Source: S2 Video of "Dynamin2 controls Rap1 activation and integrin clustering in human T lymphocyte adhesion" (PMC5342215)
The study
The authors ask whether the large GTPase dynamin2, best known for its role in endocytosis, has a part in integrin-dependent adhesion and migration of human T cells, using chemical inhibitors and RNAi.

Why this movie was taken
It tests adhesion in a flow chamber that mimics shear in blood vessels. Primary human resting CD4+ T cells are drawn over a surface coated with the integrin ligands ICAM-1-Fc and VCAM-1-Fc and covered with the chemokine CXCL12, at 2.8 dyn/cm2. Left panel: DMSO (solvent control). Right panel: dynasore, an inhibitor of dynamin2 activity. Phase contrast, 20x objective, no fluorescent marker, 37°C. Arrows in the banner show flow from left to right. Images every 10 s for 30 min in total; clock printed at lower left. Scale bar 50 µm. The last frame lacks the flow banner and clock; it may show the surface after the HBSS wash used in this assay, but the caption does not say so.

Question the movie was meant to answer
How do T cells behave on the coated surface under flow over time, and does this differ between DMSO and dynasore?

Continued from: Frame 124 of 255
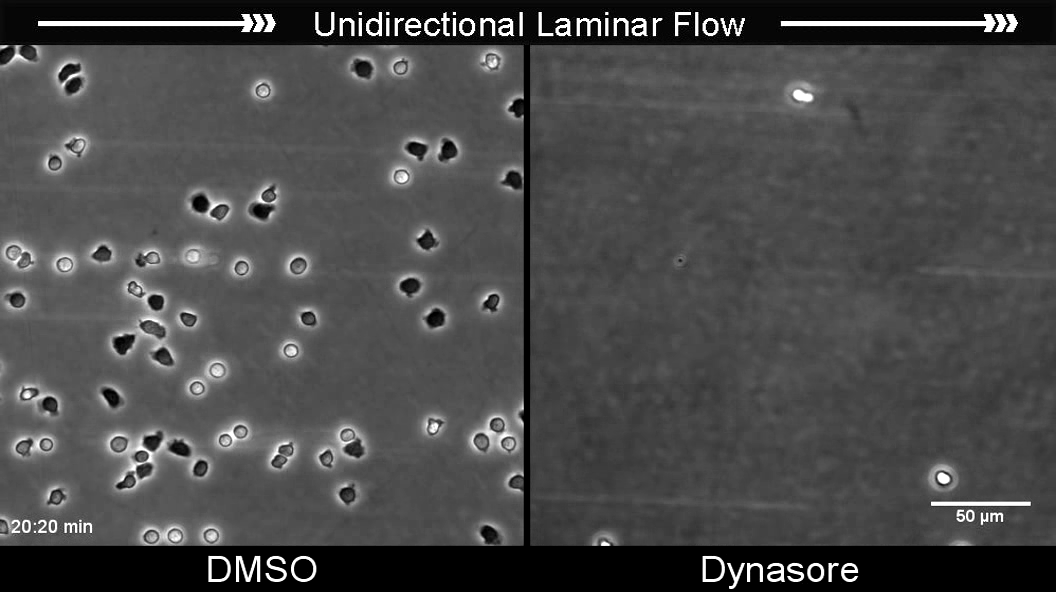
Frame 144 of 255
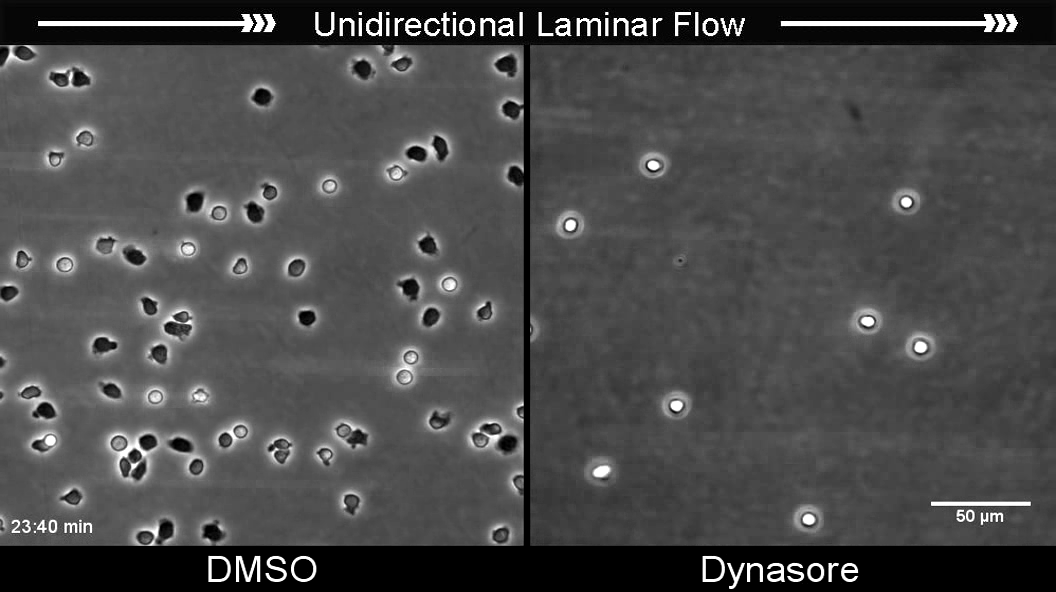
DMSO-treated T cells now strengthen existing contacts more than they add new ones: the whole-cell count stays near 70 as captures and losses roughly balance, yet more cells flatten. Two of three neighbouring round cells sprout projections by 21:30 and are dark by 22:30, and another darkens between 20:50 and 21:30, probably by actin-driven spreading. One bright cell with a dark projection flattens while advancing gradually about 7 µm upstream, again indicating traction against shear. Weak bonds still give way: one round control cell creeps about 4 µm in 130 s, then, unless replaced by another, jumps about 55 µm within 40 s.

Dynasore-treated cells make a burst of contacts, from two whole cells at 22:30 to nine at 23:10 and eight at 23:40. Yet none appears to hold: the slowest apparent matches slip at 0.2 and 0.5 µm/s, others average about 3 µm/s, and some leave. All stay phase-bright. This burst again argues that contact is available but reinforcement fails.

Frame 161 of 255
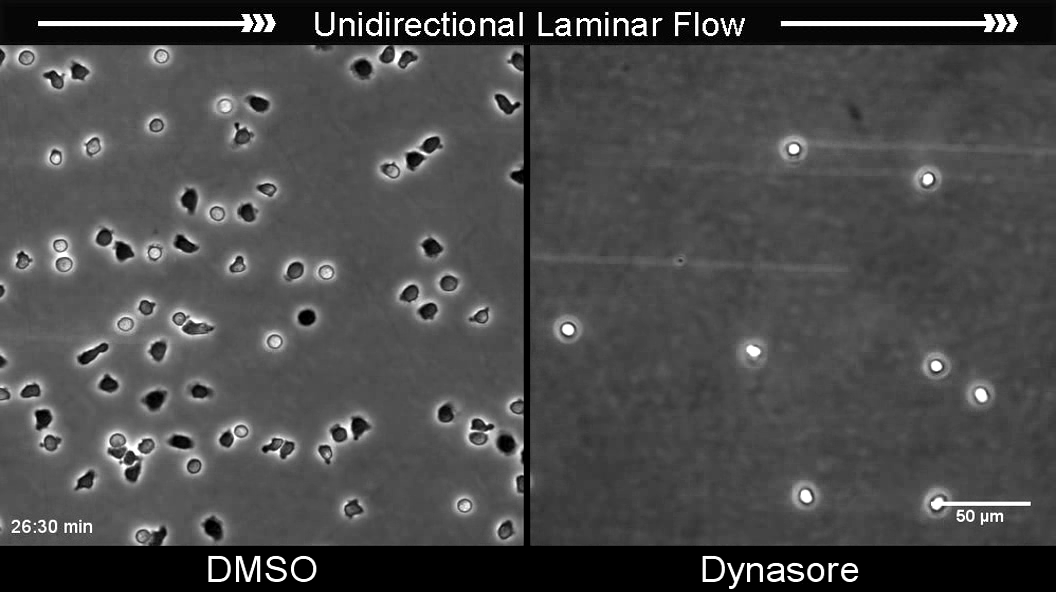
DMSO-treated T cells are now mostly reshaping and polarising, while one dynasore-treated cell shows that braking can still be strong under the drug. That treated cell, traced from 23:40, slips at 1-1.6 µm/s until 25:10, then slows to about 0.5, 0.2 and finally under 0.1 µm/s by 26:30. Its bonds therefore do accumulate, so reinforcement looks impaired rather than absent. A second treated cell creeps in at a steady 0.1 µm/s, but most others still roll or slip at roughly 1-3 µm/s, and all stay phase-bright.

Control numbers remain near 70-75. Two round cells darken in place, probably by actin-driven flattening. One dark irregular cell lengthens into a rod from about 25:10 while its body advances about 10 µm, mainly upstream, with a narrow knob trailing downstream. This is what a polarised T cell with a leading front and a rear uropod would look like, and it shows traction strong enough to work against shear. Another spread cell shifts about 11 µm, partly across the flow, consistent with crawling. Control arrest still fails sometimes: two neighbouring round cells slip at 0.4, then about 1.2 µm/s, and are gone by 25:10.

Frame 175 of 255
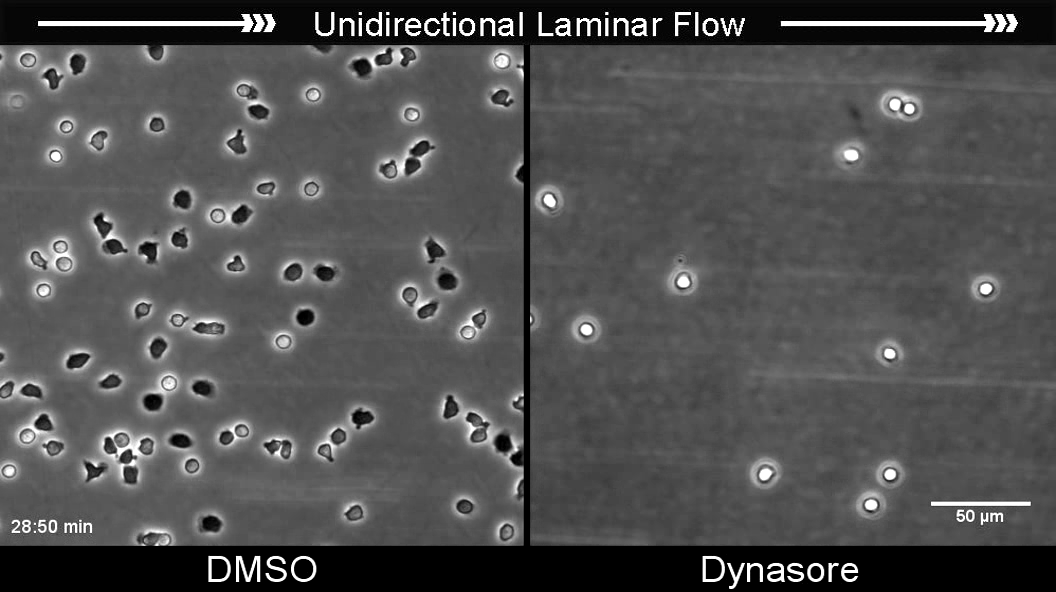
DMSO-treated T cells keep flattening and crawling, while dynasore-treated cells gather in greater numbers without consolidating. Eleven whole treated cells are in contact, yet of the eight present at 26:30 only one remains, creeping about 9 µm in 140 s; the strongly braked cell is gone. Two neighbours seen at 26:50 diverge: one slips at a steady 1.3 µm/s, covering about 150 µm, while the other nearly stops for about 40 s around 27:30, creeps at 0.6 µm/s, then probably speeds to 3 µm/s. Bond strength thus varies between treated cells under the same flow and is easily lost. A joined pair also slips unevenly. All stay phase-bright.

Whole control cells number a little over 80. One long-held round cell darkens in place between 27:40 and 28:30, probably by actin-driven flattening. The rod-shaped cell shortens and continues about 6 µm further, mainly upstream, so its crawling keeps its direction. In other work, CD4+ T cells crawl upstream on ICAM-1, alone or mixed with VCAM-1, but downstream on VCAM-1 alone [PMC6527389], so LFA-1 may dominate this cell's traction here.

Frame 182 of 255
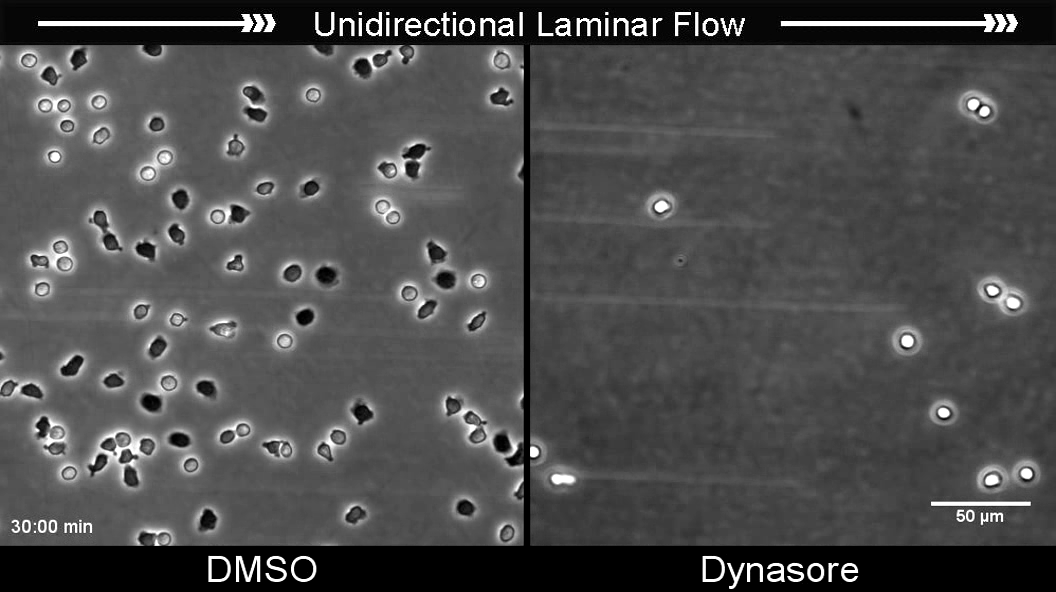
By 30 minutes under flow, DMSO-treated T cells have built a largely stable adherent layer of nearly 90 whole cells, while nine whole dynasore-treated cells still slip and stay phase-bright. The treated cell that had crept slowly since before 26:30 is lost from its place by 29:30. A treated cell leaving that spot, either this one or a newcomer beside it, reaches about 3 µm/s, then slows to 1.5 and 0.5 µm/s over the last 20 s; another drops from 0.5 to 0.2 µm/s. A third, moving at over 3 µm/s, slows abruptly beside a creeping neighbour, perhaps through cell-cell contact. Braking is not locking, however: one cell slows to about 0.5 µm/s, then regains nearly 3 µm/s. The joined pair slips about 39 µm together, so it is a true doublet.

A long-held round control cell darkens in place, probably by actin-driven flattening. Several round controls arrive near the upstream edge, but some slip onward. The dark rod-shaped cell keeps crawling, another 4 µm obliquely upstream. Nearby, a paler elongated cell moves about 7 µm downstream, so direction differs between neighbours. Impaired reinforcement remains the best explanation, though dynasore alone cannot prove dynamin2 specificity.

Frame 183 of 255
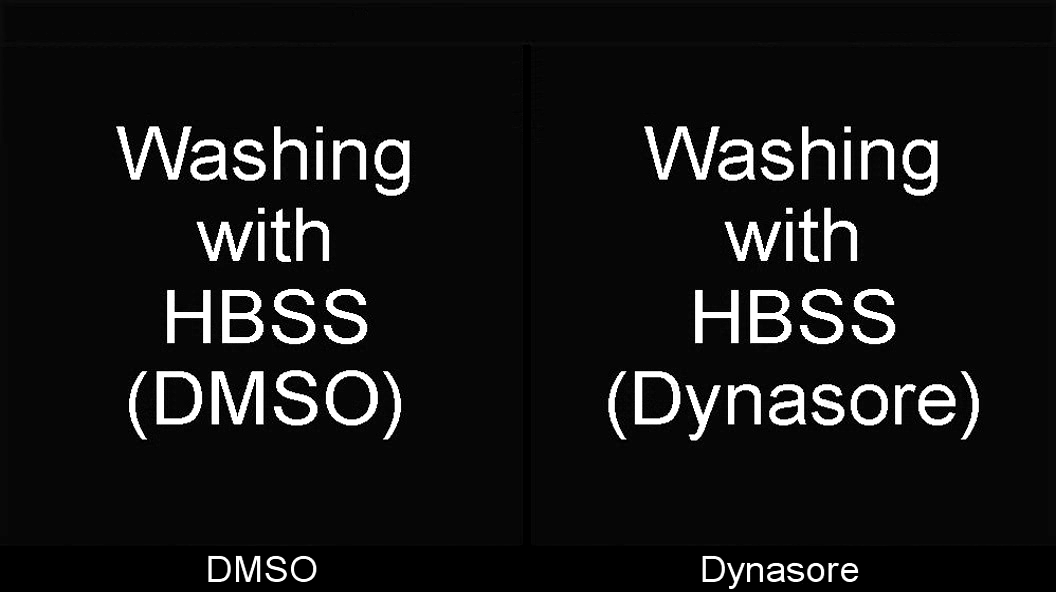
No T cell can be seen here: a caption announces an HBSS wash for each condition, so nothing new can be said about adhesion yet. It does settle an earlier uncertainty, because what follows should show the surface during or after washing.

The wash asks a cleaner question of the integrin bonds. Until now, arriving cells kept replacing those that slipped away. Once cell-free buffer replaces the suspension, only cells whose LFA-1 and VLA-4 bonds bear the load should remain. If reinforcement is impaired, the slipping, phase-bright dynasore-treated cells should mostly clear, while the dark, spread DMSO-treated cells should stay; the round controls are the less certain group.

Two unknowns limit that test. The wash shear is not given, nor is it stated whether the buffer contains dynasore, whose inhibition is reversible in other work, or the Mg²⁺ that integrins need to bind ligand.

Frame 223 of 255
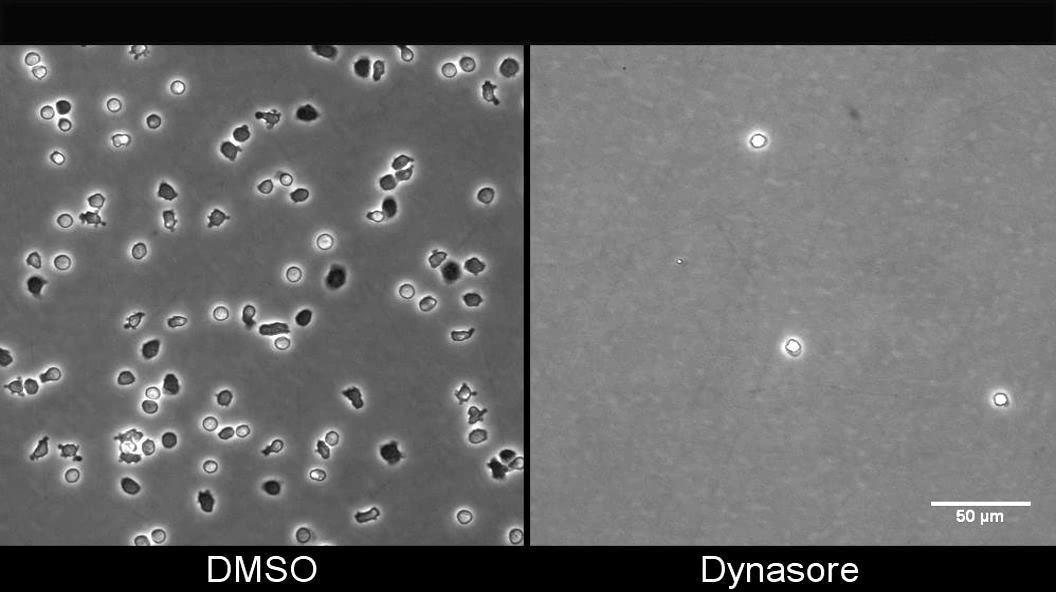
The washed surface keeps a dense layer of DMSO-treated T cells, while dynasore-treated cells have largely failed to build a lasting one. Slightly over 90 whole control cells are present, compared with nearly 90 before the wash, so there is no net loss. Only three treated cells remain, compared with nine.

The control layer has changed, however. Clearly dark, flattened cells fall from about half to about a third, and many are now paler, with rounded bodies and thin or beaded projections, probably because spread cells partly retracted during the wash. Retraction without loss means that adhesion can outlast full flattening, perhaps through remaining integrin-anchored contacts. Many control cells also lie several micrometres from their earlier places, much as after several minutes of crawling. The round cells here therefore cannot simply be equated with those that were round under flow.

The three treated cells are round and phase-bright, at most with a small dark bump. None lies where a treated cell stood at 30:00, so they had slipped there or arrived later; one still image cannot say whether they are firmly bound. Dynasore probably impairs bond reinforcement before spreading, perhaps through integrin activation, clustering or actin anchorage. The unreported wash shear and duration limit the comparison, and dynasore's off-target effects leave dynamin2 specificity to RNAi.

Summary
T cells under shear must turn brief tethers into load-bearing integrin bonds. From other work, CXCL12 acting through CXCR4 activates LFA-1 and VLA-4, which bind ICAM-1 and VCAM-1. At 0:00 most cells streamed past, and the first DMSO-treated cell slipped at 1-2 µm/s and was gone by 0:30. By 1:10 several control cells had arrested while still round. From about 2:20 some darkened and grew projections, probably by actin-driven spreading, and from about 8:00 some crawled, often upstream. Whole control cells rose to 17 by 7:20, about 42 by 15:20, nearly 70 by 20:20 and nearly 90 by 30:00. Dynasore-treated cells tethered and braked. One held its place for nearly five minutes, from 11:10 to 16:00, but then rolled off, and none visibly spread. Nine were present at 30:00. After the announced HBSS wash, slightly over 90 control cells, many paler than before, and three treated cells were present. Arrest, spreading and crawling therefore proceeded in controls, whereas treated cells stalled at reversible braking.

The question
The movie clearly answers how T cells behaved and whether the conditions differed, but only partly addresses dynamin2. Control cells accumulated, held, spread and sometimes crawled; treated cells made contact but rarely held and did not visibly spread. Frames 9, 94, 161 and 182 show the growing difference, frames 144-182 show that treated cells kept arriving and slipping, and frame 223 shows the cells present after the wash. Repeated contact argues against absent delivery, though arrival rates were not measured and may have differed. Impaired bond reinforcement fits best. Short contact is not the only reason for failed spreading: the long-held treated cell stayed round, and in the same study's static ICAM-1 assay with CXCL12, treated cells also look round while controls spread. One field per condition and unreported wash shear limit the comparison. Dynasore also perturbs membrane cholesterol, ruffling and F-actin independently of dynamin [PMC4396812], so replicates and RNAi must test the role of dynamin2.

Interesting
1. Control cells became paler and rounder after the wash without falling in number (frames 182 and 223), so adhesion may outlast full spreading. I am confident of the change in appearance, less so of its cause; retraction, altered divalent ions or a small focus change could contribute. Interference reflection microscopy during a stepped wash, with actin inhibitors, would compare contact area with detachment.

2. Dynasore-treated cells slowed below 0.1 µm/s or stopped for minutes, yet later sped up or disappeared, one going from rest to over 4 µm/s within 10 s. Their bonds may form but fail to cluster, reach high affinity or anchor to actin. The sudden release is clear; its cause is uncertain. Faster imaging, activation-reporting integrin antibodies and separate ICAM-1 or VCAM-1 coatings could distinguish these possibilities, with dynamin2 knockdown as a specificity test.

3. Spread control cells crawled in several directions with a modest upstream bias. The most persistent, which became rod-shaped, moved about 32 µm upstream between 18:00 and 30:00, while some neighbours moved downstream. In other work, CD4+ T cells crawl upstream on ICAM-1 or on ICAM-1 with VCAM-1, but downstream on VCAM-1 alone [PMC6527389], so the mixture of directions may reflect each cell's balance of LFA-1 and VLA-4. I am confident of the displacement against flow, less so of this cause. Track many cells with flow on, off and reversed, while blocking LFA-1 or VLA-4 after arrest.

